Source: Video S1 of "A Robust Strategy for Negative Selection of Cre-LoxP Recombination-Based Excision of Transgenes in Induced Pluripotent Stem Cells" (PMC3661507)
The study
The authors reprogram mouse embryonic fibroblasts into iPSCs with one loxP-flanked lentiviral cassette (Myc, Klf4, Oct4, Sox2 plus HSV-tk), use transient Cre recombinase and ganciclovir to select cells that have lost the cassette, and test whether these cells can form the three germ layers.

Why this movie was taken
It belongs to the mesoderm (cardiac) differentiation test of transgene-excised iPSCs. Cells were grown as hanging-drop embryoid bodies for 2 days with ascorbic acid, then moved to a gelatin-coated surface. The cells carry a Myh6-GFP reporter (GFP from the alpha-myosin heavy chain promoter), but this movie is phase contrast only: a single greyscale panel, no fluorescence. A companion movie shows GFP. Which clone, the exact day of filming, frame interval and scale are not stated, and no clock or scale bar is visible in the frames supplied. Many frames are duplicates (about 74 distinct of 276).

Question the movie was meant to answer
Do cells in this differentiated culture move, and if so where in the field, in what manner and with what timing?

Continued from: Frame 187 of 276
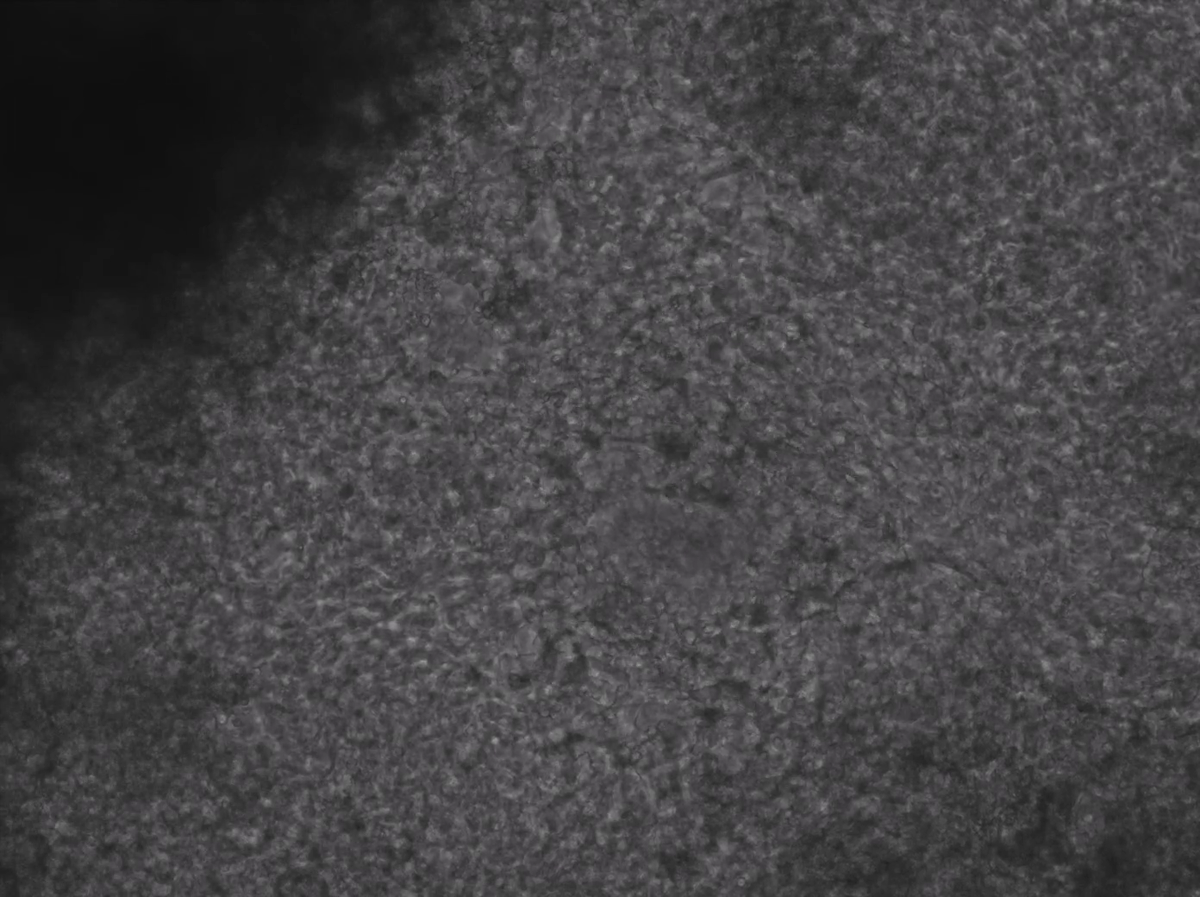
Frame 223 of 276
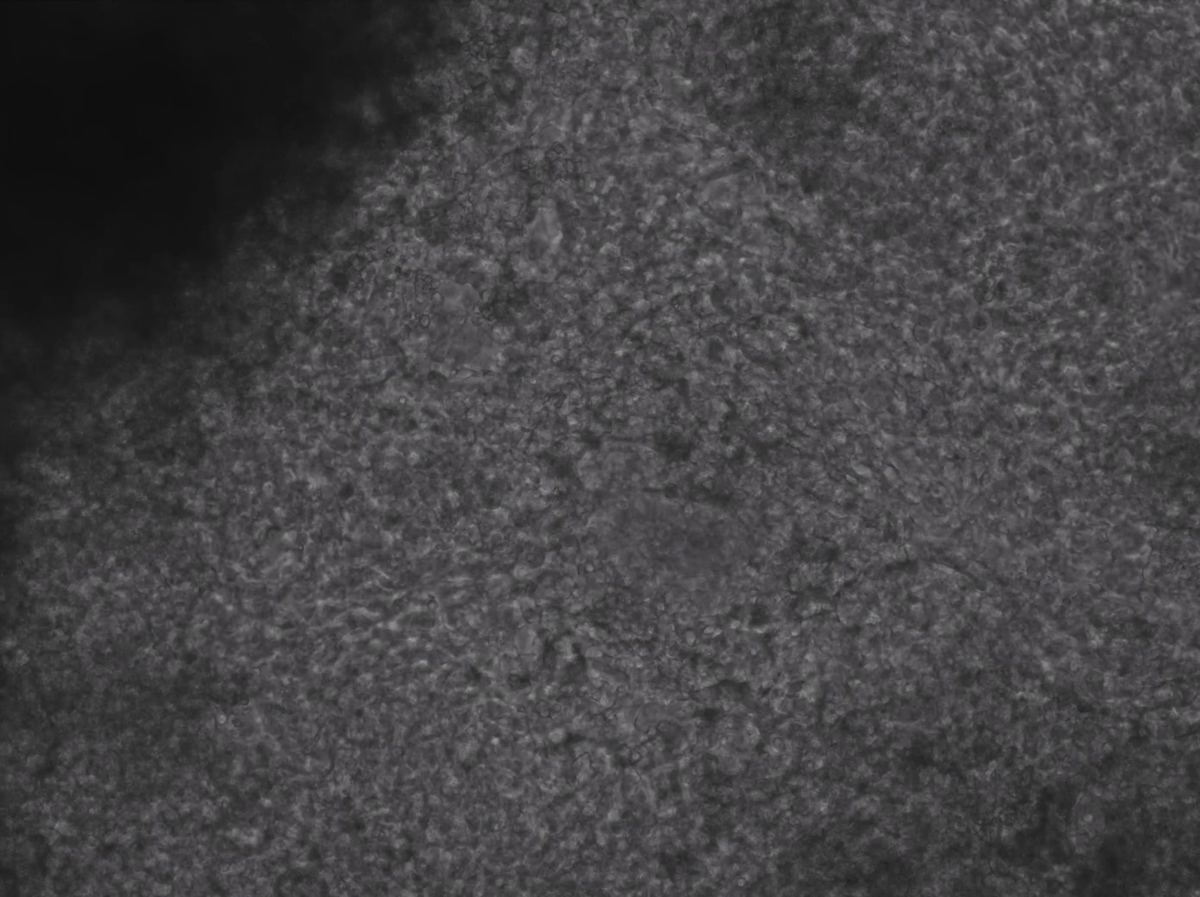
The outgrowth settles and then rests, and its next beat may be starting at the margin as the interval ends. At first the smooth patch, the arch and its streaks creep outward by a last small amount, reaching their resting places in about half a second if playback is near real time. The streaks and the gaps between patch and arch sharpen as they do. This repeats the slow tail after the previous release, so it is probably a viscous settling of the strained layer.

The cells then hold still. Any heart cells here are probably in diastole: calcium is low, myosin is largely kept off actin, and the tissue waits for a pacemaker-like cell to depolarise to threshold. The interval lasts about 1.2 seconds, a pause like the one before the last beat.

In the final image the islet beyond the arch shifts outward by a fraction of a pixel while the arch and smooth patch stay almost in place. The shift is close to the limit of what can be measured, but the same islet moved in the same direction just before each contraction whose start was sampled.

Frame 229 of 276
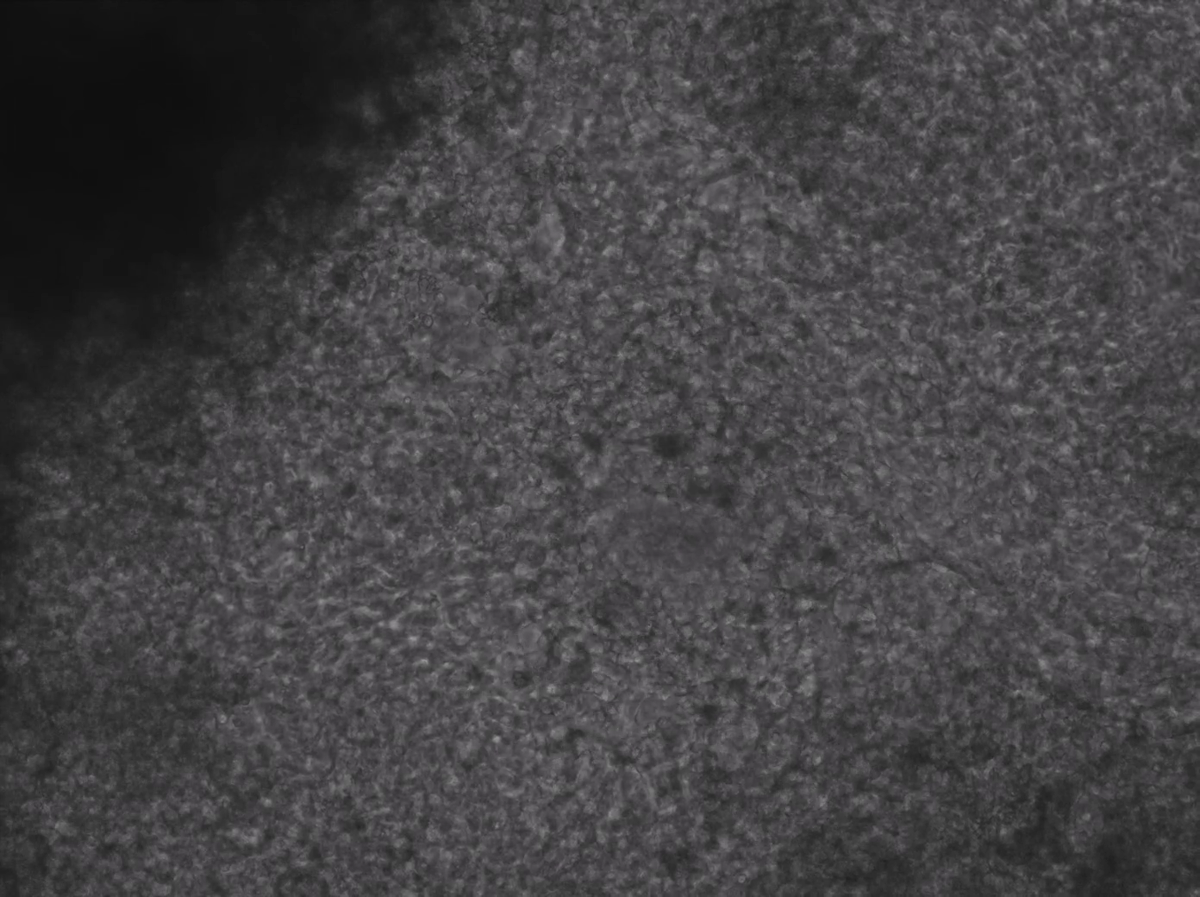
The outgrowth contracts again, ending the rest that followed the last recoil. The cells hold their resting form until the very end, then are drawn together within one newly sampled image. The arch slides inward and the streaks above it move further and blur, the smooth patch is pulled up and inward on its arch side, the slit on its upper edge becomes a rounder gap, and the dark, rounded area returns beneath it. The gap pair moves in from the opposite side, while the dark corner's edge shifts by less than a pixel. The displacement is as large as in the first contraction and larger than in the last two, perhaps because this image falls nearer the peak.

A depolarisation probably spread through coupled cardiomyocytes, releasing calcium and letting myosin pull across the patch. The abrupt onset is sharpened by duplicated frames, though it must be far faster than crawling.

If playback is near real time, this contraction follows the last by about 1.6 seconds, and that one followed its predecessor by about 1.8. The longer gap before those, 3.2 seconds, holds the tail of a probable beat halfway through. The spacing therefore suggests a slow, fairly regular pacemaker near 35 beats a minute, not one that skips.

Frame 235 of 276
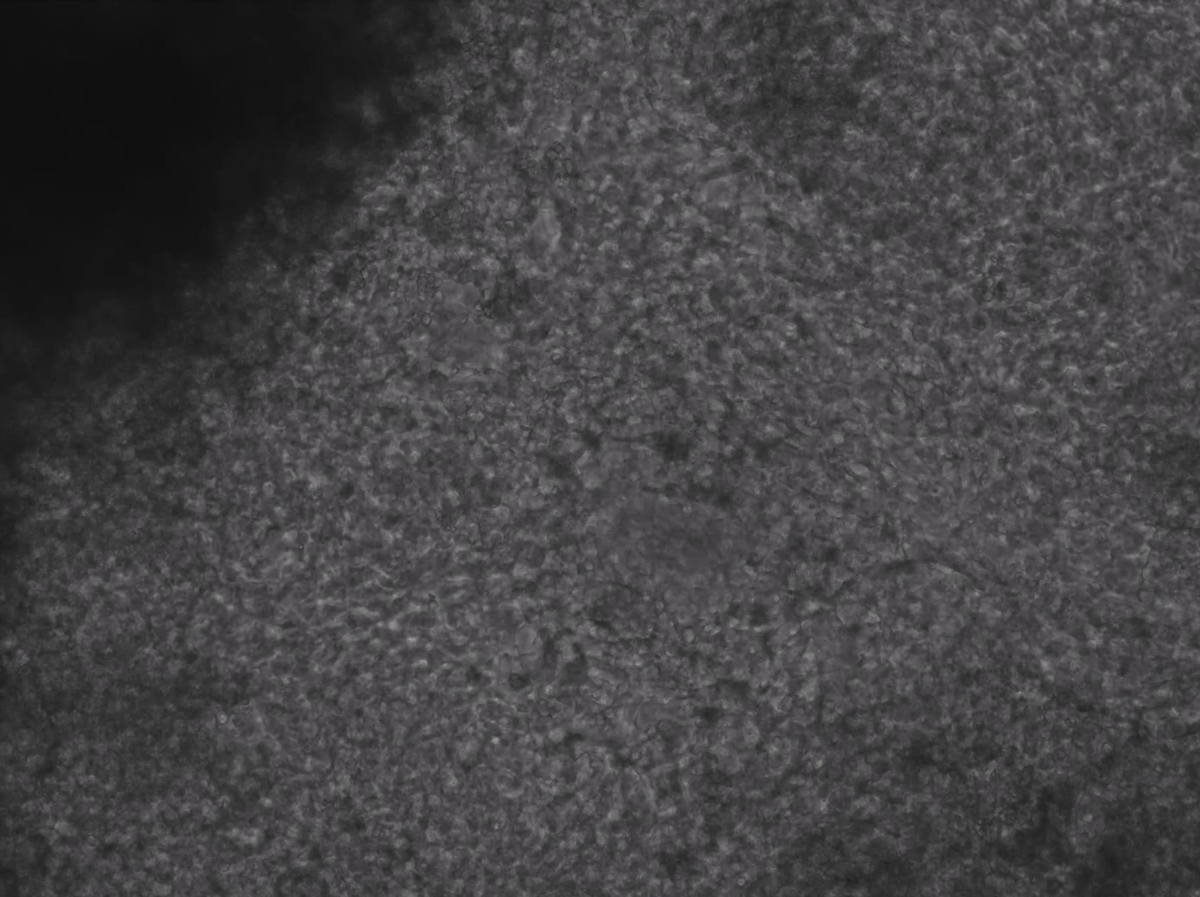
The outgrowth relaxes, completing another twitch. Its cells stay drawn in for most of the interval, then release together near the end: the smooth patch spreads toward the arch, the arch and its streaks slide back outward, the dark, rounded area flattens, and the rounder gap on the patch's upper edge begins to close to a slit. The dark corner's edge moves by only a fraction of a pixel.

The release is less complete than the last two, with a fifth to a third of the displacement remaining. Because the preceding image showed a larger contraction, the likeliest reason is that both images fall slightly earlier in the twitch than before. A stronger beat with a longer release is also possible. The direction of return is the same as before, as expected if adhesions and matrix store the strain elastically.

If playback is near real time, the fully contracted form lasted less than 0.4 seconds, like the previous twitch, and this release follows the last by about 1.6 seconds, matching the spacing of the contractions. Such repeatable timing and form suggest a regular pacemaker driving a coupled patch, probably cardiomyocytes. The sampling is too sparse to compare the strength of individual beats.

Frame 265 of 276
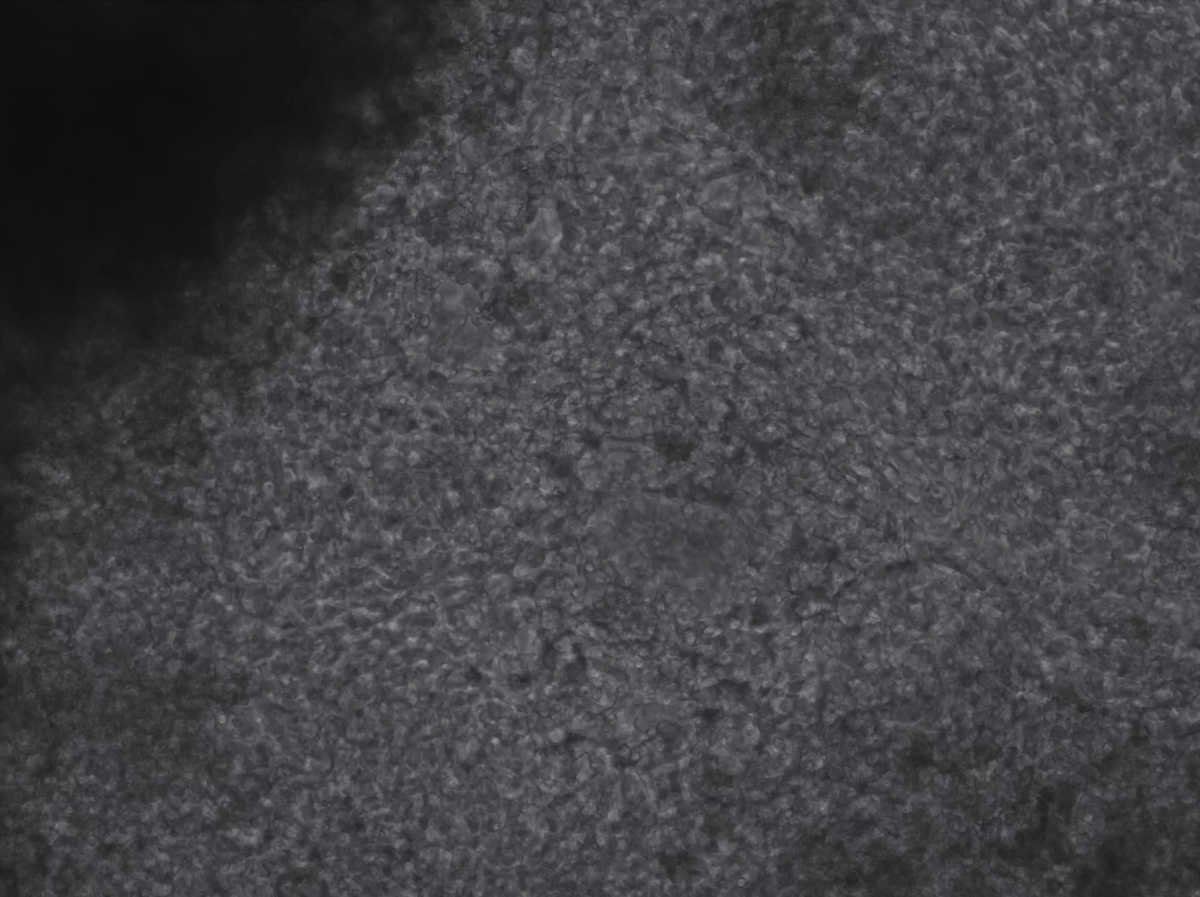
The central outgrowth is at rest again after settling a little further from its fast recoil. The arch, its streaks and the smooth patch creep outward over about half a second to a second if playback is near real time, the rounded area beneath the patch fades more, the slit right of the gap pair darkens and the streaks sharpen. The cells come back to within about a fifth of a pixel of their resting places before the beat, and no new contraction appears.

The same slow tail followed the earlier releases, with a similar time course. Probably the fast recoil returns most of the strain, then matrix and passive neighbours creep back viscously; a slow tail of calcium clearance could also contribute. Compression refining detail after a fast movement may add to the sharpening. It does not easily explain the movement, which also appeared around frame 79 with no contracted image before it.

About 1.2 seconds have passed since the last full contraction. With beats roughly 1.6 to 1.8 seconds apart, any cardiomyocytes here should still be in diastole, with pacemaker-like cells drifting toward threshold. The marginal islet, which tends to move first, is also still. The quiet therefore fits the slow rhythm but cannot confirm it.

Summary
These transgene-excised iPSC derivatives form a dense, probably multilayered outgrowth that beats. Four contractions are seen in full form, at frames 31, 127, 181 and 229, each released by the next new image (37, 133, 187 and 235). The tail of a probable fifth is seen at frame 79. In each, cells over more than half the field are drawn toward a point beyond the larger dark gap, on its dark-corner side, by roughly 2 to 4 per cent of their distance from it. Some 70 to 85 per cent of the displacement is then recovered in one step and the rest over about half a second to a second. The cells return to within a fraction of a pixel of their starting places.

The likely mechanism, known from other heart cells, is that a pacemaker-like cell fires, current spreads through gap junctions, calcium release lets myosin pull on actin, and calcium removal allows elastic recoil. The movie shows only the mechanical result. Calcium and electrical coupling are inferred.

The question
Yes, the cells move. The movement is a sideways convergence and recoil of the central outgrowth, including the arched line and the smooth patch, with some tilting through focus. The edge beside the dark corner moves less than a pixel and the far flank not at all, so it is not drift. Crawling would not reverse along its own path.

The contractions at frames 31, 127, 181 and 229 are 96, 54 and 48 frames apart, and the tail at frame 79 splits the longest gap in two. If playback is near 30 frames per second, that is one beat every 1.6 to 1.8 seconds, about 35 a minute, with no sign of a skipped beat. The fully contracted form lasts less than 0.4 seconds. New images come only every six frames and the true frame interval is unstated, so the absolute rate and the twitch shape remain uncertain.

Phase contrast alone cannot identify cardiomyocytes. The companion Myh6-GFP movie appears to show the same field: its GFP-rich patch overlies this region and pulls in toward the same place. That makes cardiomyocytes the probable source.

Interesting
First, beats seem to begin at the outer margin. The islet beyond the arch shifts before the main pull (frames 25, 121, 175 and, barely, 223), and the rim at the arch's foot draws together on its own at frames 121 and 175 before being swept inward. In the companion movie, GFP-positive cells lie in both places. Confidence is moderate that this order is real and low that it is the path of excitation. High-speed voltage or calcium imaging, then cutting the link between islet and rim, would test it.

Second, the region that moves is much larger than the GFP-rich patch, which fills roughly a tenth of the field. A compact group of heart cells is probably towing passive neighbours. Confidence is moderate, because dim or out-of-focus GFP cells could be missed. Sarcomeric actinin staining of the same field would show how far the muscle extends.

Third, the slow tail of recoil has a time constant near 0.2 to 0.3 seconds and follows every release. It also appears at frame 79 without a contracted image before it, which argues against a compression leftover. Tissue viscosity or slow calcium clearance could cause it. Confidence is moderate that it is real and low about its cause. Simultaneous calcium and motion imaging, with and without SERCA inhibition, would separate them.

The rate itself is not clearly abnormal: unmodified mouse ES cell-derived cardiomyocytes were reported at about 43 beats a minute in one study (PMC4575154).

